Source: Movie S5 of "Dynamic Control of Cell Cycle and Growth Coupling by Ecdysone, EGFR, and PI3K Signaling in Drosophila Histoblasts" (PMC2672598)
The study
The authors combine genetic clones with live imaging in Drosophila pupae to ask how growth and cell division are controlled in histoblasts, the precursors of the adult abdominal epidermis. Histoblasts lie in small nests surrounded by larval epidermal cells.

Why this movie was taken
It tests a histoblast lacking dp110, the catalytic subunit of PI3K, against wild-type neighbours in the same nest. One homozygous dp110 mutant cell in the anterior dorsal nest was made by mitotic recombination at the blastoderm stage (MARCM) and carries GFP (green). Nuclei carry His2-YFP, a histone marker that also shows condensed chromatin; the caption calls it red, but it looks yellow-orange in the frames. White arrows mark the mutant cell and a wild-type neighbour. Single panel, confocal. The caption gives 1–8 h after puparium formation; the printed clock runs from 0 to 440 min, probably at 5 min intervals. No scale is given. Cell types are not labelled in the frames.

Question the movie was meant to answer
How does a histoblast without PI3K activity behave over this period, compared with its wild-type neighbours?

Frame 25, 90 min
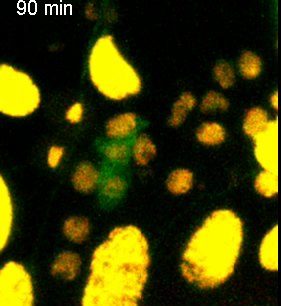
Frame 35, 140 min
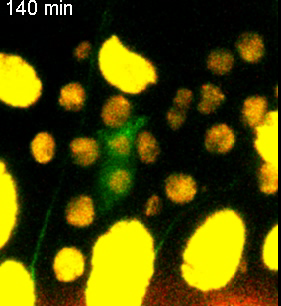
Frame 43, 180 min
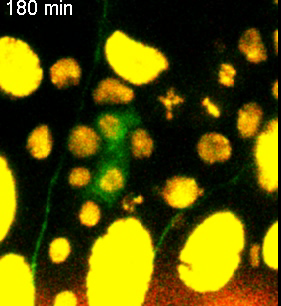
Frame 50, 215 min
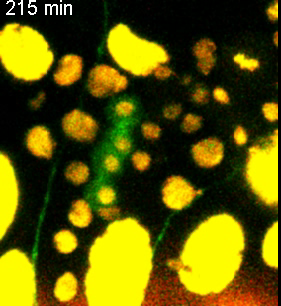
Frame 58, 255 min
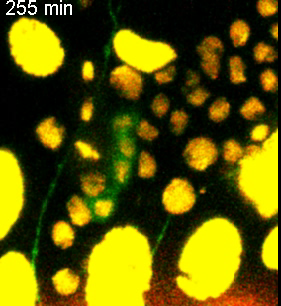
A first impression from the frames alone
Two wild-type sisters differ by about 100 min in cycle length. Frames: one division at about 50 min gives two trackable daughters. The side cell splits by about 265 min (roughly 215 min), while the tip cell condenses around 350 min and splits by about 365–370 min (roughly 315 min) with a much larger nucleus. Sisters elsewhere here usually divide within 5–20 min of each other. The background does not predict this. Inference: the cells share a mother and age, so position (the tip cell abuts a larval cell), unequal inheritance of mass or cell-cycle regulators, or a transient G2 hold could account for it. This spread is larger than the lag attributed to the mutant clone, so it bears directly on the movie's main comparison.

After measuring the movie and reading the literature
Sister skin-precursor cells divide 105 minutes apart
In one fly pupa, one pair of genetically normal sister cells, born with nuclei of about equal size, divided about 105 minutes apart, while the 13 other sister pairs that could be followed to division in four movies divided within about 30 minutes of each other; the cause is untested.

The cause could not be tested: the movie has no S/G2 or membrane marker for these cells, and the case is one pair.

Histoblasts leave larval G2 arrest after puparium formation and divide about every 2.5 h, reportedly without G1. The first reader saw two wild-type sisters beside a dp110 mutant clone that broke this rhythm.

That is seen. One metaphase plate splits at 50 min. The side daughter splits at 260 min and the tip daughter, beneath a larval nucleus, at 365 min. Cycles are about 210 and 315 min, a gap of 105 min. Tracking is continuous, and the one look-alike neighbour keeps its own path.

The size claim is overstated. The sisters start alike (293 and 306 px) and measure 740 and 757 px at 185 min. The tip is then 16-28% larger for a while, and the two are about equal (740 and 724 px) just before each condenses. Condensed chromatin is no larger in the tip cell. I infer, without a marker, that the late step is entry into mitosis.

How unusual is it? Of 14 sister pairs followed by eye in four movies, 1 has a gap above about 30 min; among wild-type pairs, 1 of 10. These were the pairs that could be followed, not a random sample. The tip is not the slowest cell either: another wild-type pair born at about 65 min has not divided by 440 min.

Position is tempting. The tip nucleus is indented beside the larval nucleus at about 170-250 min and divides after moving off. But an S4 edge pair divides about 5 min apart, an S1 pair near larval nuclei divides together, and the faster sister's nucleus is also indented for a time. Chance delay as synchrony fades is at least as good.

The paper states falling synchrony and pictures one undivided sister in Fig S1A, without a measured gap in the passages read. Fig 6B's legend says wild-type neighbours also make eight cells by 430 min; three families I counted have four, four and two. So the first reader is right that wild-type spread here exceeds the mutant's lag, and a single chosen neighbour is a weak yardstick. The nearest paper, PMC8967408, reports sister cycle times only partly correlated (0.55) in the later expansion phase; what remains new is one early-phase example.

Verdict: a real single case of a known kind. Many edge pairs with FUCCI and membrane markers would settle the cause.

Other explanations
1. Contact with or squeezing by the larval cell (about 0.2). For: the tip nucleus is indented beside the larval nucleus at about 170-250 min, and it divides after rounding up and moving off; n = 1. Against: an S4 edge pair near larval nuclei divides about 5 min apart; an S1 pair near larval nuclei divides together; the side nucleus is also indented at about f36-41, so deformation is not special to the slow sister.
2. Unequal inheritance of cytoplasm or regulators (about 0.15). For: not visible here, so not excluded. Against: nuclear area and histone signal are about equal at birth.
3. Effect of the neighbouring mutant clone (about 0.05): both sisters lie against it, so it does not readily explain a difference.
4. Light damage (about 0.05): should act on both sisters and neighbours alike.
5. Tracking error or wrong sister (about 0.04): would need a swap; positions are continuous.
6. Extra DNA in the tip cell (about 0.02): its mitotic figure is no larger than its sister's and it divides normally.

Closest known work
PMC8967408 (opened, passages; nearest): same tissue; cleavage cycle about 2.7 h before 3 h APF, then slowing, later a pause with about half the cells in G2/M. Sister cycle times correlate (0.55) in the later expansion phase, with no obvious spatial pattern, so sisters differing in cycle length is known there. Left as new: one 105 min gap in the early cleavage phase.
PMC2672598 (source, opened): same movie; falling synchrony at population level; Fig S1A shows one undivided sister; no gap measured in passages read.
PMC4538364 (opened, passages): control early divisions synchronous; miR-965 mutants and string overexpression make them asynchronous. Same stage, but ours is a normal pair.
PMC11175506 (opened, passages): larval cells compress histoblasts in larvae, where there are no divisions.
PMC4501849 and PMC7018508 (abstracts only): sister asynchrony in C. elegans; lineage correlations in cultured mammalian cells.

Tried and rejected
Plain nearest-centroid tracking failed at f46-47 for both cells; replaced by eye-anchored tracking, which still cuts badly at f42 and f56.
Nuclear areas at f45-47 discarded for the side cell because the drawn arrow is inside the outline.
'Much larger nucleus': overstated; 16-28% larger at 205-215 min, about equal before condensation.
Extra DNA: not supported, within the limits of display-scaled signal.
Larval contact as a sufficient cause: spoken against by edge pairs in S1 and S4.
Identity swap: looked for, not found.
S3 unusable for sister timing. The 2007 Ninov paper was not found in the open collection.

